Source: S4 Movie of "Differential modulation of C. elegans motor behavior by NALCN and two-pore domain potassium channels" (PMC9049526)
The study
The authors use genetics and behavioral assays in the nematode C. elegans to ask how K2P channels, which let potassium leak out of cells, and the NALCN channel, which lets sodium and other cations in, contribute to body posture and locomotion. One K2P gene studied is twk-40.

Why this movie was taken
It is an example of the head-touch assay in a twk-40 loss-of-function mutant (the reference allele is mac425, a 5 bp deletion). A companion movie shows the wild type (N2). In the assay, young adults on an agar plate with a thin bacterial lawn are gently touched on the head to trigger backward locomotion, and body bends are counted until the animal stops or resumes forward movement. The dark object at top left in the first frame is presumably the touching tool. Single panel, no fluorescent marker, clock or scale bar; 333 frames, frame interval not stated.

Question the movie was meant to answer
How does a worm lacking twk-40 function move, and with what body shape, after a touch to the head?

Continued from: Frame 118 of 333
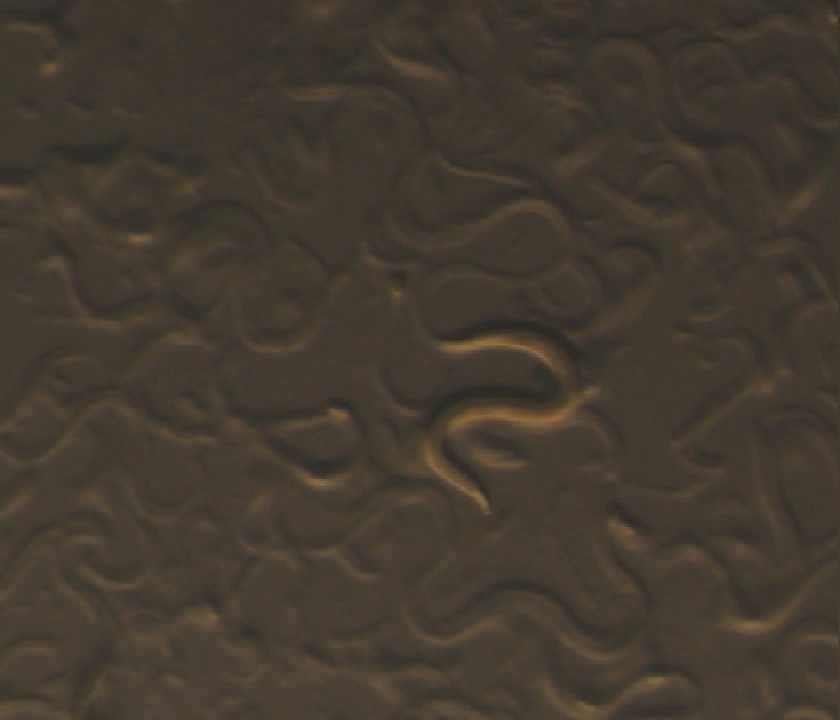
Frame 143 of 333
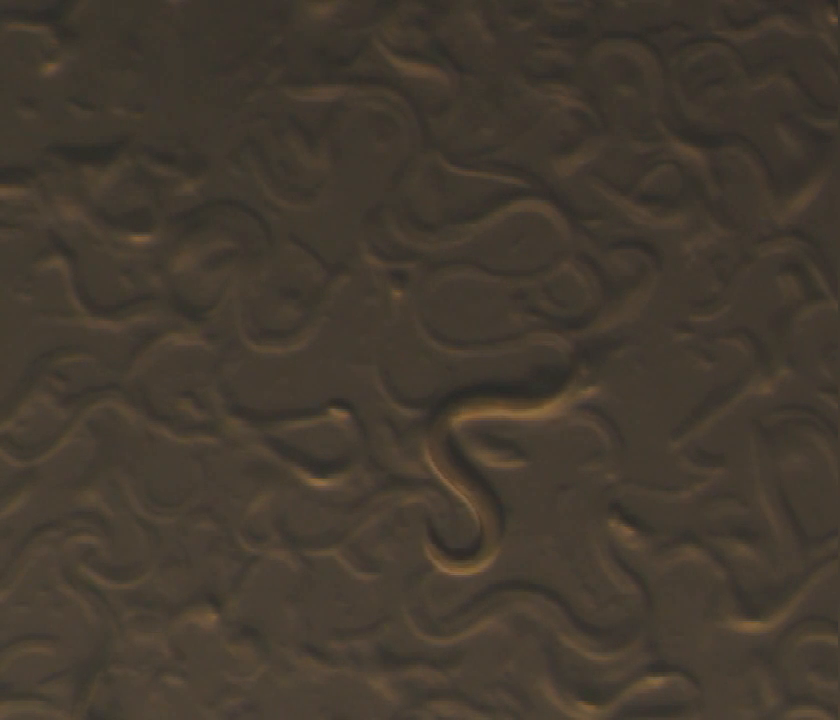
The mutant is still reversing and has switched sides at its tail once more, adding a fifth backward bend. The tail first extends nearly straight, then turns and curls until its tip points back toward the midbody. The straight tip in the last note was therefore the start of the next switch, probably as A-type motor neurons passed their drive to the opposite muscle. This bend is a full hook, deeper than the fourth, so the shallower cycle did not mark a decline in bending.

The fourth bend keeps its place on the agar while shifting from the posterior third to just ahead of midbody, and the head has slid almost entirely out of the third, without an obvious sweep. Head and tail each travel roughly a third of body length, with no clear slowing.

Long-lasting excitation of AVA or the motor neurons without TWK-40 could sustain this deep, alternating rhythm, but the cell responsible cannot be identified here, and the final bend count still needs the wild-type comparison.

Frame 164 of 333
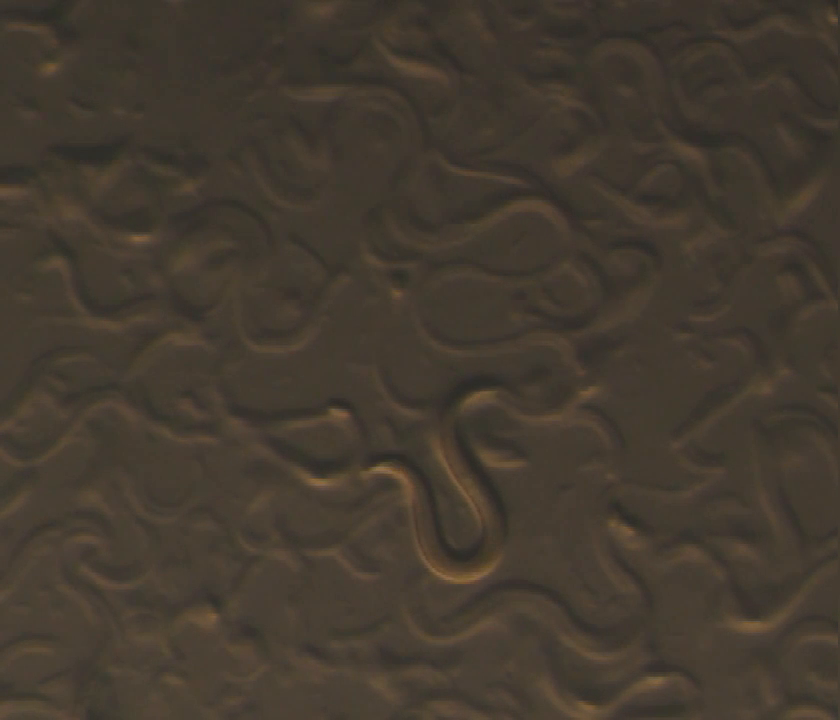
The mutant is still reversing, and its tail has switched sides again to start a sixth backward bend. The tail first extends alongside the midbody, closing the fifth bend into a hairpin, then turns outward through roughly a right angle late in the interval, probably as posterior A-type motor neurons pass their drive to the opposite muscle. The tip is also reaching an older groove that could guide it, so this bend must grow before its depth can be judged.

The fifth bend shifts from near the tail to just behind midbody, and the fourth now lies near the head. There the front of the body curls inward and leaves a new groove beside its old path, so the fourth bend deepens as it reaches the neck. The headward wave driving neck muscle probably explains this better than an early turn, because backing continues.

Head and tail each travel about a quarter of body length without clear slowing. The command for backing still holds, fitting prolonged AVA excitation without TWK-40.

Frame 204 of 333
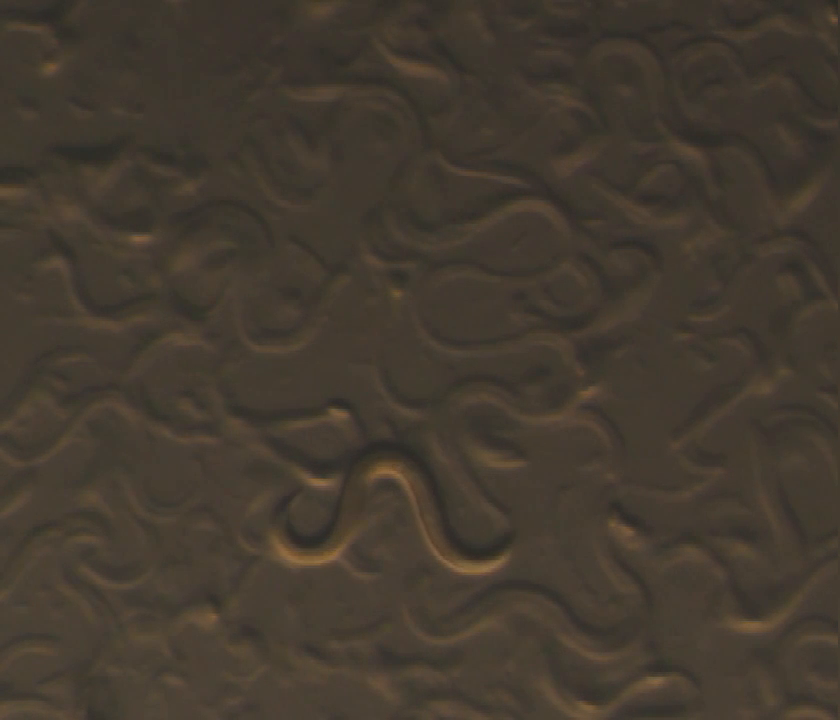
The mutant is still reversing. Its sixth backward bend has matured and a seventh has started at the tail. The tail leaves the older groove and turns away from it, so that groove does not explain the sixth bend, which grows into a steep arch and shifts to about midbody. The tail then swings to the opposite side and curls into a hook, probably as posterior A-type motor neurons pass their drive to the other muscle and D-type neurons relax the side that was contracted.

The arch is more open than the fifth bend's hairpin, so bend depth again varies between cycles. The head slides back out of the fourth bend and most of the fifth, leaving them as empty grooves, without a head sweep or turn. Head and tail each travel about half a body length, close to the earlier pace per frame.

The backward rhythm therefore shows no sign of fatigue or of handing over to forward crawling. Prolonged AVA excitation without TWK-40 could sustain it, but wild-type bend counts are still needed.

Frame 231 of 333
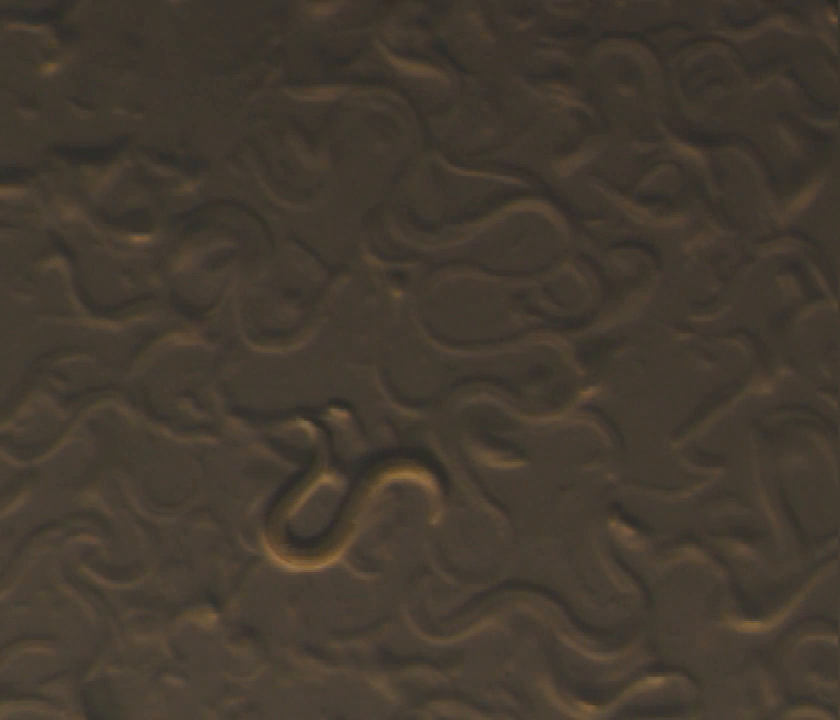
The mutant is still reversing, and its tail has begun an eighth backward bend as the sixth reaches its neck. The tail extends out of the seventh bend, leaving it a large hook that now takes in much of the midbody and posterior, then turns sharply to the opposite side. A-type motor neurons have probably switched their drive again, though the tip is among older grooves that may guide it.

The head leaves its old groove, straightens, then curls toward the inside of the sixth bend as it draws back. The neck bows about 4–5% of body length off its old path, and the once open sixth arch tightens as it passes forward. In the first five bends the neck moved only about 2–3%, in odd and even bends alike, so this is a larger neck bend rather than clear proof that one side responds more strongly. Stronger neck-muscle drive, perhaps with a weaker tyramine brake, could produce it, and it could also be an early turn.

The tail advances by only about 20–25% of body length, somewhat less per frame than in the last interval, and it is pushing through disturbed lawn. Backward drive persists, consistent with excess AVA excitation without TWK-40, but the pace may have begun to ease.

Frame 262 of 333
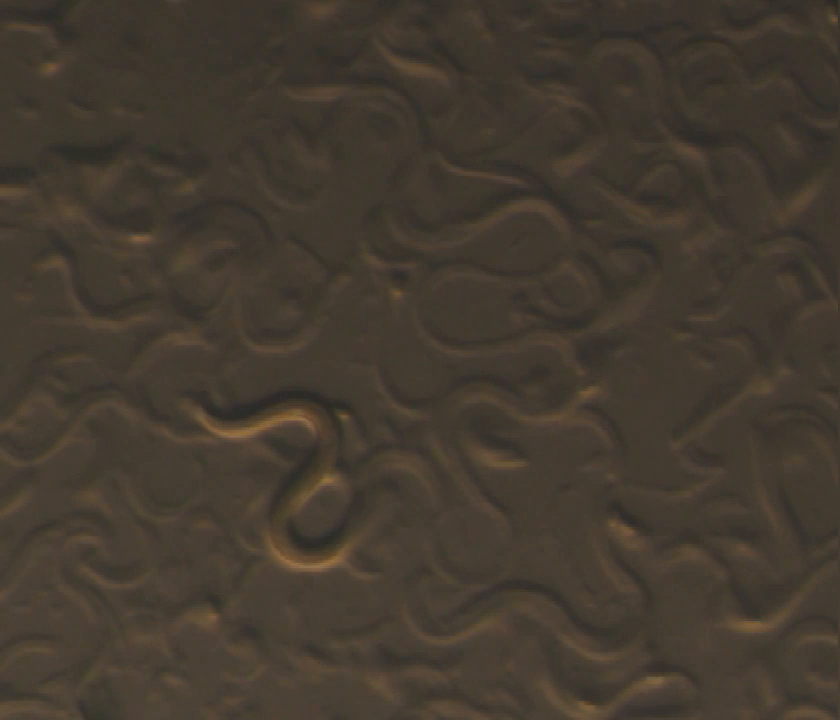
The mutant is still reversing: its eighth backward bend has formed and a ninth is probably starting at the tail. The tail curls to extend the eighth bend into an arch over the posterior third, then its tip turns the opposite way late in the interval, probably as posterior A-type motor neurons switch their drive again and D-type neurons relax the side that was contracted. The arch is more open than the seventh bend's hook, and the tip is meeting older grooves, so some of this last turn could be passive.

The hook stays almost fixed on the agar but now lies toward the head. The head uncurls and slides back through the sixth bend, leaving an empty groove, which argues against the early turn I considered in the last note.

Head and tail each move roughly 30–35% of body length, or about 1% per frame. That is still slower than the 1.3–1.4% or so of most earlier intervals, so backward drive may be easing, although the rough lawn could also be adding drag. The state nonetheless holds, as prolonged AVA excitation without TWK-40 would predict, and bend depth still varies between cycles.

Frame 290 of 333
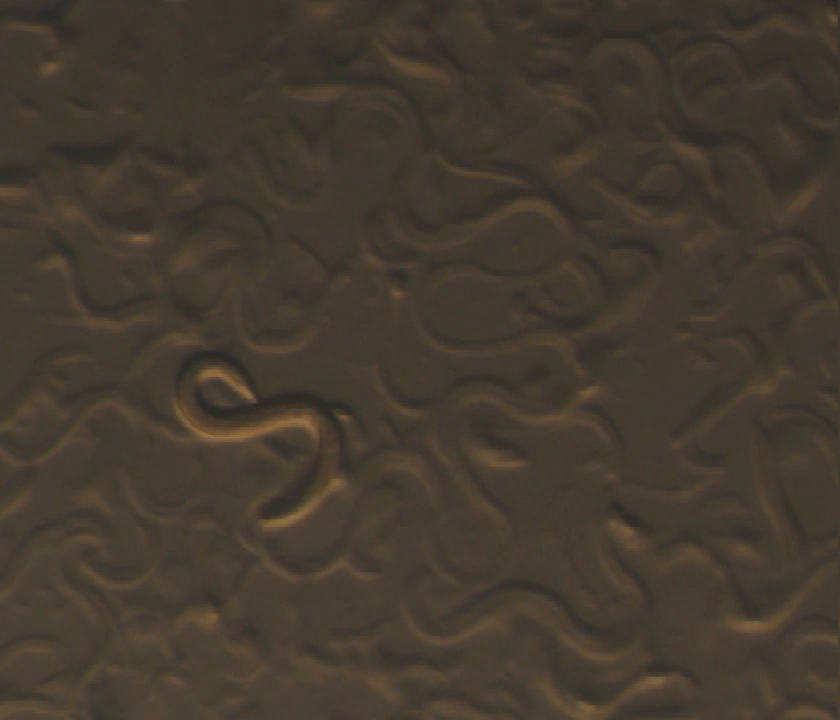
The mutant is still reversing, and its ninth backward bend has become one of the tightest so far. The tail curls through well over half a circle until its tip reaches the midbody. This self-directed coiling overrides the grooves, so the passive steering I considered in the last note cannot explain it. Posterior A-type motor neurons have probably switched drive to the opposite muscle.

The head slides out of the seventh bend, leaving it as an empty groove, with the neck staying close to its old path. It then straightens and swings late toward the inside of the eighth bend. This is another large neck movement, and it is to the same side as in the sixth bend. A bias to one side is possible, but two cases cannot establish it, and an early turn remains another explanation.

The tail travels roughly a quarter of body length, but its pace falls by about half in the last dozen frames, before the tip has settled against the midbody. That contact may impede it, or backward drive may be weakening. Deep bending nonetheless persists, consistent with excess AVA or motor-neuron excitation without TWK-40.

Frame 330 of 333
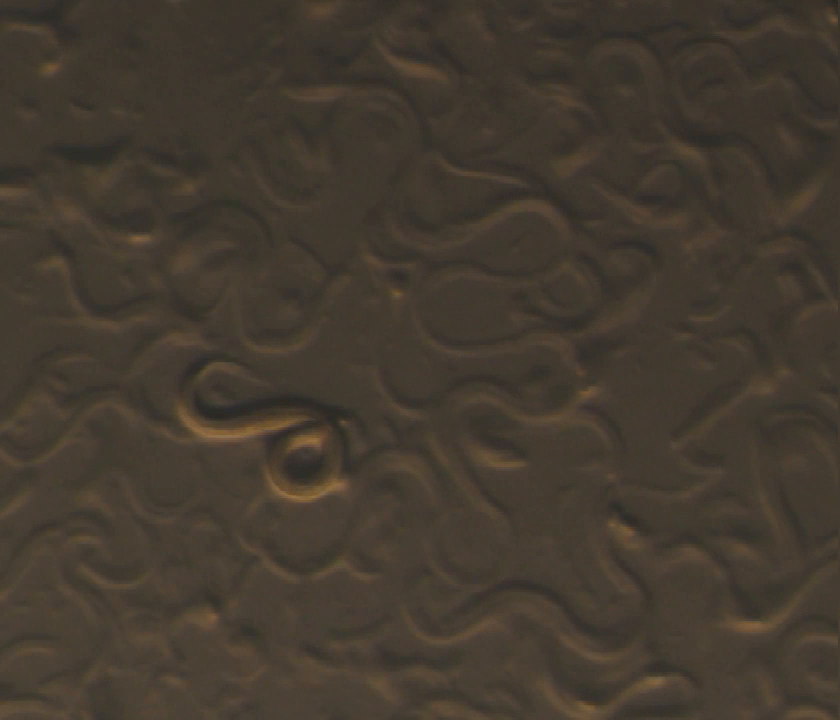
The mutant has ended its reversal with a deep turn and started moving forward. The tail stops advancing first, while the neck curls toward the inside of the eighth bend. From about frame 310 the head rounds a closed ring and meets the body, as the tail lifts off the midbody and withdraws around the ninth bend, leaving an empty groove. The late tail slowing in the last note is therefore better read as the end of backward drive than as contact drag alone.

In other work, touch-evoked reversals of four or more body bends most often end in an omega turn, always made to the ventral side, probably triggered by RIV neurons driving ventral neck muscle (PMC3614513), as AVA output yields to AVB and B-type motor neurons. Probably the same happens here, making the even-numbered bends ventral, though neither side is identified.

The mutant made roughly nine deep bends before switching, so its backward state was long but not locked. In the companion wild-type movie I count about five shallower backward bends before a similar closed turn, though that clip does not show the touch. Losing TWK-40 may therefore delay the handover and deepen the backward bends, but a closed coil is normal and is not itself a sign of the mutation.

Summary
In other work, head touch excites touch neurons that recruit AVA and A-type motor neurons, while GABAergic D-type neurons relax the opposite muscle, sending bends from tail to head. TWK-40's potassium leak should restrain neurons that use it, reportedly including AVA (PMC11811770).

The mutant is already steeply bent at touch (frame 1) and begins backing by frame 6. It continues after the tool leaves, the old front bend running off its head (frames 13–14). The tail forms its first deep bend by frame 39, and this bend reaches the head by frame 79. Tail bends then alternate sides, with about nine formed by frame 290. Each stays nearly fixed on the agar while the body slides back through it, leaving an empty groove. The tail slows from about frame 280 and stalls near 300. From about frame 310 the head closes a ring while the tail withdraws, so the animal is moving forward. Inferred neural activity was never imaged. With no frame interval, times are frame numbers only.

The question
After head touch, this twk-40 mutant backs up for a long time with steep, often hairpin-like bends, then makes a deep turn and moves forward. Backing spans roughly frames 6–300 and about nine bends.

The companion movies support exaggerated bending. Mutant backward bends turned the body by about 130–250°, often leaving head and tail only a third to a half of body length apart. Wild-type backward bends turned it by about 110–175°, with head and tail 0.6–0.7 of body length apart. The frame 1 bends (150–160°) fall within that backward range but exceed wild-type forward bends (60–100°), and the companion twk-40 forward movie is also deeply bent (95–210°). Touch therefore did not create the posture, although the deepest hairpins here appeared during backing.

The wild type made about five backward bends before turning, but its clip does not show the touch and its agar is smoother. One worm per movie cannot establish how much longer mutants reverse. AVA hyperexcitability fits, but motor neuron or muscle effects remain possible.

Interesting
1. The neck left its old path by about 2–3% of body length in the first five bends and the seventh, but by 4–5% in the sixth and eighth, which curve the same way as the final coil. Late neck drive may be growing on one side, probably ventral, as the turn approaches. Confidence is low. Mark the vulva side in many worms, compare wild type, and test *lgc-55* and *tdc-1* mutants.

2. The reversal ended in a closed omega-like turn, as in the companion wild-type movie and most wild-type worms elsewhere (PMC3614513). The switching circuit probably still works without TWK-40, only later. I am fairly confident of the turn, less of its circuit. Image AVA and AVB calcium through the handover, and restore TWK-40 in AVA alone.

3. Bend depth varied between hairpins and open arches while alternation continued. Rough pace fell from about 1.3–1.4% of body length per frame in most intervals before frame 204 to about 1% after it, possibly because drive was fading or because the lawn there was rougher. Depth and rhythm may be controlled separately. Confidence is low. Track curvature and speed at known frame rates on fresh lawns without old grooves.

